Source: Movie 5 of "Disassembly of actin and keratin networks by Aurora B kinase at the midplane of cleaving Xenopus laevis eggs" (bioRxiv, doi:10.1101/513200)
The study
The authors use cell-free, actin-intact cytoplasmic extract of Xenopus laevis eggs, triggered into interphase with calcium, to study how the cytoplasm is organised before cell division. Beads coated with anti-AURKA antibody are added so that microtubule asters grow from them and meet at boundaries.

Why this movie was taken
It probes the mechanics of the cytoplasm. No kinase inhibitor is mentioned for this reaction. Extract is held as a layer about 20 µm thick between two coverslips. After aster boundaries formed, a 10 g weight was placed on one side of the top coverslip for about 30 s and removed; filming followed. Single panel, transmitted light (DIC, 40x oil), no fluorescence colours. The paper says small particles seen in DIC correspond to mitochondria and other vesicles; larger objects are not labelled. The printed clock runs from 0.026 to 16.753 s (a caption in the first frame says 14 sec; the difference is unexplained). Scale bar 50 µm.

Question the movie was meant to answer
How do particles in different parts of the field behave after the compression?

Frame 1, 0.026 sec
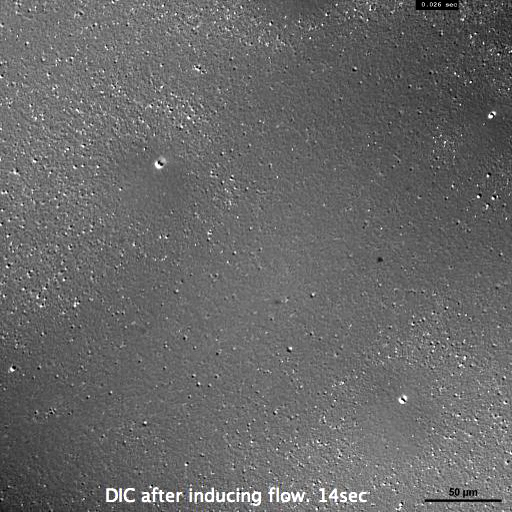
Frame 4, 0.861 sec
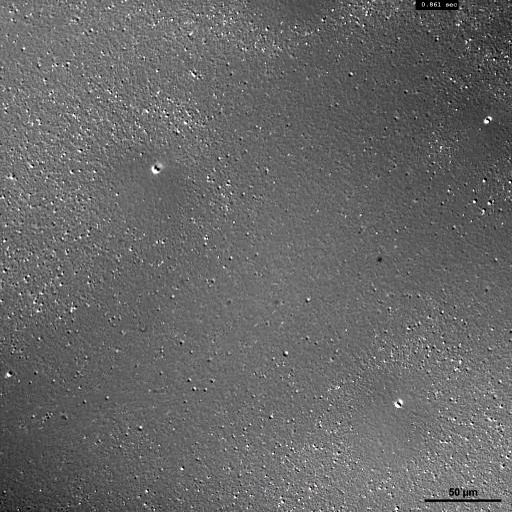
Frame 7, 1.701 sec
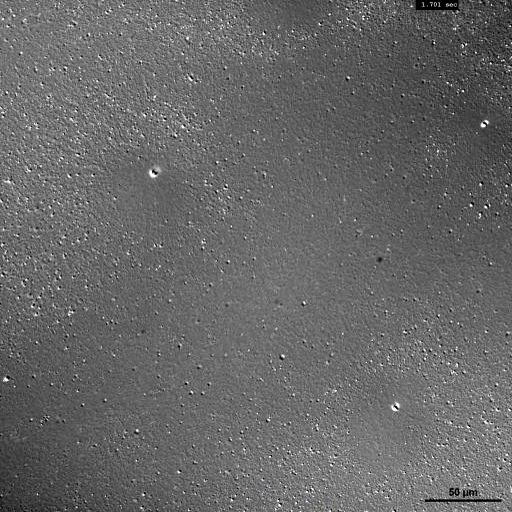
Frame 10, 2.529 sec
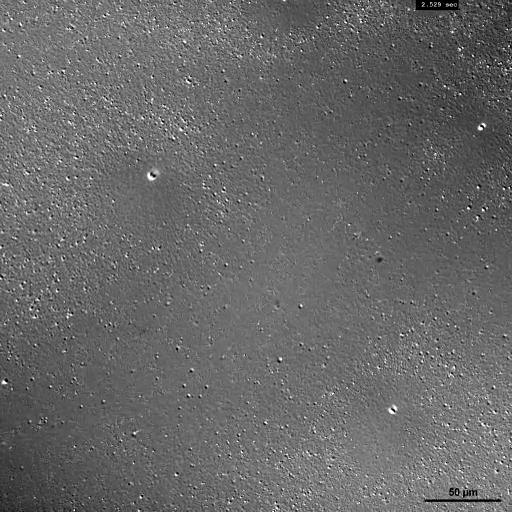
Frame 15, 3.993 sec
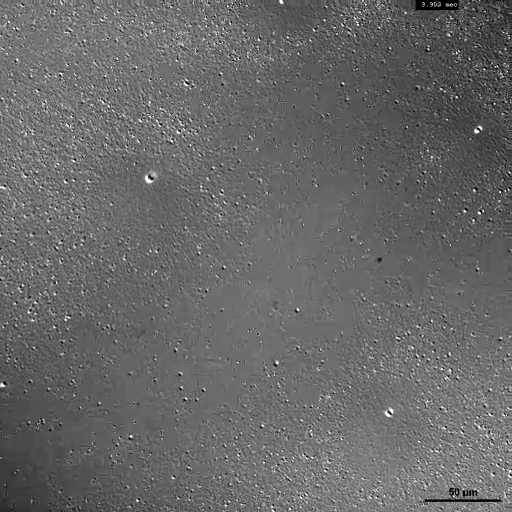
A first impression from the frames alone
Boundary slip speed is roughly constant from the start, so the two motions may be independent rather than progressively uncoupling. The notes stress a fast-tracer to aster speed ratio growing from under 2 to over 10. Subtracting instead of dividing, using the notes' own speeds, gives about 3-5 µm/s of slip at almost every interval (about 3.5 early, about 3 near frames 15-22, about 4-5 later). This is seen in the frames as read in the notes. My inference is that the movie superposes a decaying movement shared by everything and a nearly steady flow confined to the corridors. The boundary would then already be mechanically separate at the first frame, and the rising ratio would only reflect the shared motion dying away. A dip of the fastest tracers near frames 15-22, followed by recovery, may be real or may come from sampling different particles.

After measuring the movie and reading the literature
Fast channel flow persists as asters slow
In one recording of squeezed frog-egg cytoplasm, the fastest particles in the channels between microtubule asters outpace the asters by about 4 micrometres per second both in the first 2 seconds and in the last 8, although the asters slow about 25-fold; slower channel particles do partly slow with them, and video compression hides much of the time between.

Limits first: this is one movie of one squeeze. No repeat, barasertib movie or glass-fixed marker is available, and video compression damages the middle of the recording. One measurement went against strict constancy.

Frog-egg cytoplasm was squeezed, released and filmed for 17 s. The first reader proposed that channel particles outrun the asters by a roughly constant speed from the start, so the growing fast/slow ratio only reflects asters coming to rest.

All three bead-centred asters start at about 4.6 µm/s and brake to about 0.2, with time constants of 2.3-3.1 s. In frames 1-5, 22 of 66 corridor tracks already slip faster than 1.5 µm/s, against 11 of 315 aster tracks; dense image correlation shows the same band at frames 1-3. The fastest tenth slips at 3.96 µm/s early (131 tracks) and 4.00 late (464 tracks): ratio 1.01, interval 0.71-1.47. Its slope on aster speed is -0.09, interval -0.38 to 0.28. Meanwhile the fast/aster ratio climbs from 1.7 to about 20. For fast particles, then, subtraction supports the first reader, though a rise of up to about 45% is not excluded.

The slower body of corridor particles behaves differently. Its 75th percentile falls by about a third relative to the beads (interval of ratio 0.49-0.92); against a local aster reference the fall is no longer clear (0.63-1.14). Corridor medians also fall during the early frames. Some corridor material therefore seems to slow with the gel.

Near frames 13-26 fast slip drops to 1.9-2.5 µm/s and few fast tracks remain (2 of 50 at frames 17-21). There the codec wipes corridor texture, flat pixels rising from 11% to about 52%, and the loss tracks the dip (rho -0.87). Some bright tracers slow and recover; another does not. The dip is unresolved.

The interpretation is partly supported: the channels slip from the first filmed moment. 'Independent motions' is not shown. My inferred reading is one lasting pressure, which loads a gel that settles and drives a channel that keeps flowing. Slide drift may add to the shared motion; it would spoil aster speeds and ratios, not slip.

The source paper shows channel flow from two frames at the end, peak about 7 µm/s, and whole-field displacement under barasertib. Later work describes co-moving poroelastic asters with counterflow along their boundaries. What remains new is the time course, in this one movie.

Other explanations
1) Progressive uncoupling (slip rises as asters brake): disfavoured for the fast tail, late/early 1.01, but the interval (0.71-1.47) allows a rise of up to about 45%, and top-5% slip did reach 5.2-5.7 at frames 49-55. Probability 0.15.
2) All slip decays with the asters: rejected for the fast tail; partly true for the slower bulk, whose 75th percentile falls about a third. As a full account 0.03; as a partial component 0.5.
3) Slide or stage drift after removing the bolt makes up much of the shared motion: not excluded, since the only fixed marks look like optical dirt. Slip is immune; aster speeds and ratios are not. Later bead displacements differ (14 vs 20 µm), so some is deformation. Probability 0.3.
4) A real slowing at frames 13-26: some bright tracers slow and recover, but change place and perhaps depth, and the codec removes most others. Probability 0.35.
5) Tracking artefact: disfavoured by the aster control (80/6,007 vs 168/902) and continuous kymograph tracks. Probability 0.02.

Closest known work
Nearest: the source preprint 10.1101/513200 (opened): same movie, same channels, late snapshot. Left as new: only the time course (early slip and its comparison with late slip) in this one movie.
PMC7759381 (Pelletier 2020 eLife; passages opened): same extract; asters co-move as a deformable gel, DIC organelles flow oppositely along F-actin-poor interaction zones, poroelastic regime argued. Differs: active aster separation at µm/min, no imposed pressure.
PMC13640693 (Bai 2026 preprint; passages opened): fluidized midplane with compensating inward flow and a Stokes model. Differs: actomyosin-driven, µm/min.
PMC13008352 (Malboubi 2026 eLife; passages opened): biphasic poroelastic response and pressure gradients sustained for minutes in cells. Differs: no boundary channels.
PMC6545092 was tried from memory as the published version; not in the collection, not read.

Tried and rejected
First PIV died without output; rerun with FFT. Late whole-window PIV understates corridor flow because codec-frozen texture pins it near zero, so tracks were used; the same bias could lower late medians in a check. A check's first epoch used a smoothed bead velocity that was too low (3.3 vs 4.6) and inflated slip; replaced in a check. Ridge traces c1 (first steps), c3 and c6 hop between particles there and were not used; c2's last values (8-9) exceed the other trackers and are not relied on. Fastest-few statistics in a check rest on 3 tracks of about 40 per early epoch and overlap in time, so a check was run with non-overlapping windows, a local aster reference and bootstrap intervals. Its steps are whole pixels (about 0.6 µm/s per 4 steps), so medians near zero are coarse. Searches found no time-resolved compression study of these boundaries; that is a limited search.

